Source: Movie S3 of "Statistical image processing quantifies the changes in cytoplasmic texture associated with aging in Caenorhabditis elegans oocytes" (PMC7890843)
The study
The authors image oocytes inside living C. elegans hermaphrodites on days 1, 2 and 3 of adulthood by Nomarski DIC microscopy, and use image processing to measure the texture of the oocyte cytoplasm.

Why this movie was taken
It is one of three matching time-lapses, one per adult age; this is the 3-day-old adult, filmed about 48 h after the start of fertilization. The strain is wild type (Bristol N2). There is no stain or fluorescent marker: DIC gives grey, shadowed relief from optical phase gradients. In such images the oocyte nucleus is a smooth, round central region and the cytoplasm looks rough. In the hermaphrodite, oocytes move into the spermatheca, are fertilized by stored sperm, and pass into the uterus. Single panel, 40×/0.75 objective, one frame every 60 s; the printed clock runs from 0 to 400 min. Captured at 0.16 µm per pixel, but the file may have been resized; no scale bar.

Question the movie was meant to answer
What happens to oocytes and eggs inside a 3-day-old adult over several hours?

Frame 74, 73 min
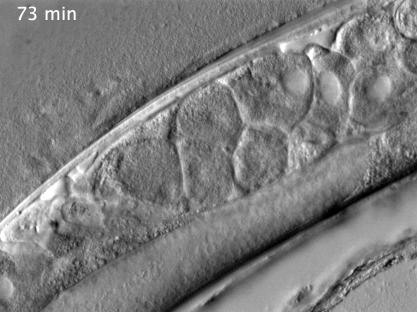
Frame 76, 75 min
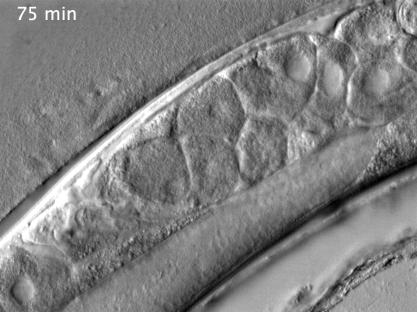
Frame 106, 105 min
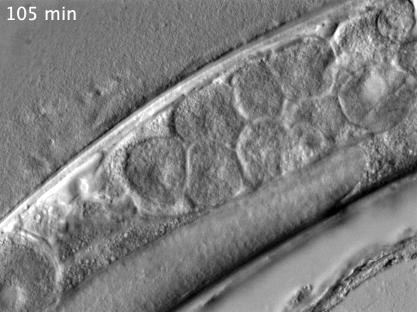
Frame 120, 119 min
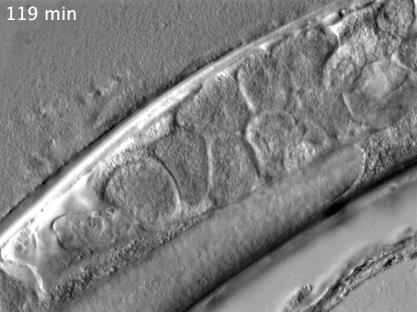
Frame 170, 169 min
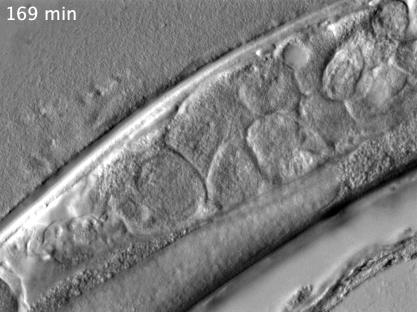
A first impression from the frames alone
The two oocytes that enter the spermatheca with a nucleus still visible are the two that clearly come apart. From my notes, the oocyte entering at about 64 min has a nucleus that is only fading, and it loses its border just after ejection at 70 min. The one entering at about 153 min keeps a round nucleus until about 157 and disintegrates at 160-162 min. The one entering at 111 min has no distinct nucleus and stays whole. In normal C. elegans, nuclear envelope breakdown begins several minutes before ovulation. Possibly ovulation ran ahead of maturation here, so the oocyte surface or cortex was not yet remodelled to survive the exit valve. That would link rupture to a mistimed programme and not simply to rough squeezing. The sample is tiny, the third probable rupture (305 min) has no recorded nuclear state, and later intact oocytes (219, 339 min) show ambiguous pale patches.

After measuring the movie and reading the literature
Leftover nucleus does not predict which eggs burst
In this one three-day-old worm two or three of ten eggs burst on leaving the sperm-storage chamber, but six of the seven that stayed whole also entered with a pale nucleus-like patch, so seeing a patch does not mark the eggs that burst.

The decisive test could not be made: how long before entry each oocyte's nuclear envelope broke down, against whether it burst. There is no envelope marker, and for the six later oocytes the nucleus lies outside the picture before entry. What follows concerns only whether a patch was visible, scored by eye, unblinded, in one worm.

The first reader noticed that two oocytes which burst had entered the spermatheca with a visible nucleus while one that stayed whole had not, and suggested that ovulation had outrun maturation.

The individual events are real. The oocyte entering at frame 65 carries a pale nuclear area and after exit becomes granular material smeared around its neighbour. The one entering at frame 154 does likewise. The one entering at frame 112 shows no clear patch and stays whole, although a fading pale area was visible minutes before.

The association does not hold across the ten deliveries. Patches are also seen in six eggs that stay whole, and in a third probable rupture: three of three ruptured, six of seven intact. Restricted to the five early deliveries, with clearer patches, it is two of two and two of three. Neither count separates the classes, and neither is large enough to exclude a modest effect.

Measurement is weaker than inspection. Patch contrast overlaps (ruptured 25, 28, 56; intact 30 to 45 in five), but the method missed one plain patch, found equally bright discs in the patchless oocyte, and often found a brighter disc elsewhere in the same cell. In the day-1 movie two of three intact oocytes show a patch by eye, briefly; the measure is positive in three frames and negative in three. The day-2 movie could not be scored.

A likely but inferred reason is ordinary cell biology: after envelope breakdown the former nuclear volume stays wrapped in ER that excludes granules (PMC11222656), so a pale area need not mean an intact envelope.

One observation favours the first reader. The frame-65 oocyte has a rounder, crisper nucleus before entry than two intact neighbours. One case cannot carry a rule, and day-1 oocytes that stay whole keep a crisp nucleus until one or two frames before entry.

The source paper attributes day-3 failure to eggshell and cleavage errors, citing this movie. The nearest known result is crushing at the exit valve in pezo-1 mutants (PMC7340503). Why these eggs burst, weak surface or rough squeezing, is untested, and nothing new is established.

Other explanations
(1) Ovulation runs ahead of maturation and causes rupture (first reader): about 0.05. For: D4's nucleus looks crisper at f59-63 than those of intact D2 and D3; D5 fits. Against: D2 and other intact eggs also enter with a visible patch; day-1 nuclei are crisp until 1-2 frames before entry. The decisive interval test could not be run for D6-D11.
(2) Focal plane decides whether D5's patch is seen: about 0.6, not exclusive. For: single plane; a fading patch at f104-109. Against: no z-stack; true earlier breakdown in D5 is equally untested.
(3) Bursting from a weak eggshell or surface: about 0.5 as cause. For: the authors report eggshell errors on Day 3. Against: no shell or membrane marker.
(4) Bursting from squeezing at the exit valve: about 0.4. For: borders are lost within 1-2 frames of exit in D4, D6, D9, as in pezo-1 mutants. Against: intact exits are interleaved; valve opening is not resolved at 1 frame/min.
(5) Lost border is defocus: about 0.1 for D4 and D6, 0.25 for D9. Against: a granular coat persists around neighbours.

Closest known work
Nearest: PMC7340503 (opened, passages), pezo-1 mutants: oocytes crushed on leaving through a spermatheca-uterine valve that does not fully open. Same: breakage at exit. Differs: mutant, whereas this is one ageing wild-type worm with no valve marker.
PMC5148669 (opened, passages): envelope breakdown is the first DIC sign of ovulation; exc-6 mutants break oocytes during entry. Differs: breakage at entry, mutant.
PMC11222656 (opened, passages): granules and mitochondria are excluded from the former nuclear region after breakdown. Bears on the patch, not on rupture.
PMC5603424 and PMC13042291 (found, not opened): eggshell review; EGG-1/EGG-2 and eggshell integrity.
Left as new: nothing established. Two or three bursts in one day-3 wild-type worm fall within the failure the authors already describe; the nuclear rule is not upheld.

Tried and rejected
An automatic brightest-disc detector locked onto the valve spot and cell edges, and zygote controls scored as high as oocytes; not used. Hand-placed discs with a within-cell null are selection-biased, missed D3 and are not specific; kept as secondary. Backward nucleus tracking slipped in D4, and its edge and contrast values did not separate ruptured from intact. Frame differences could not time ovulations in S1 and S2 because the worms moved. Texture ratios did not separate patches. Dwell (ruptured 6, 6-7, 5 min; intact 4-6 min) shows no clear separation, though two of three ruptured eggs are at the long end; at one frame per minute this is untested.

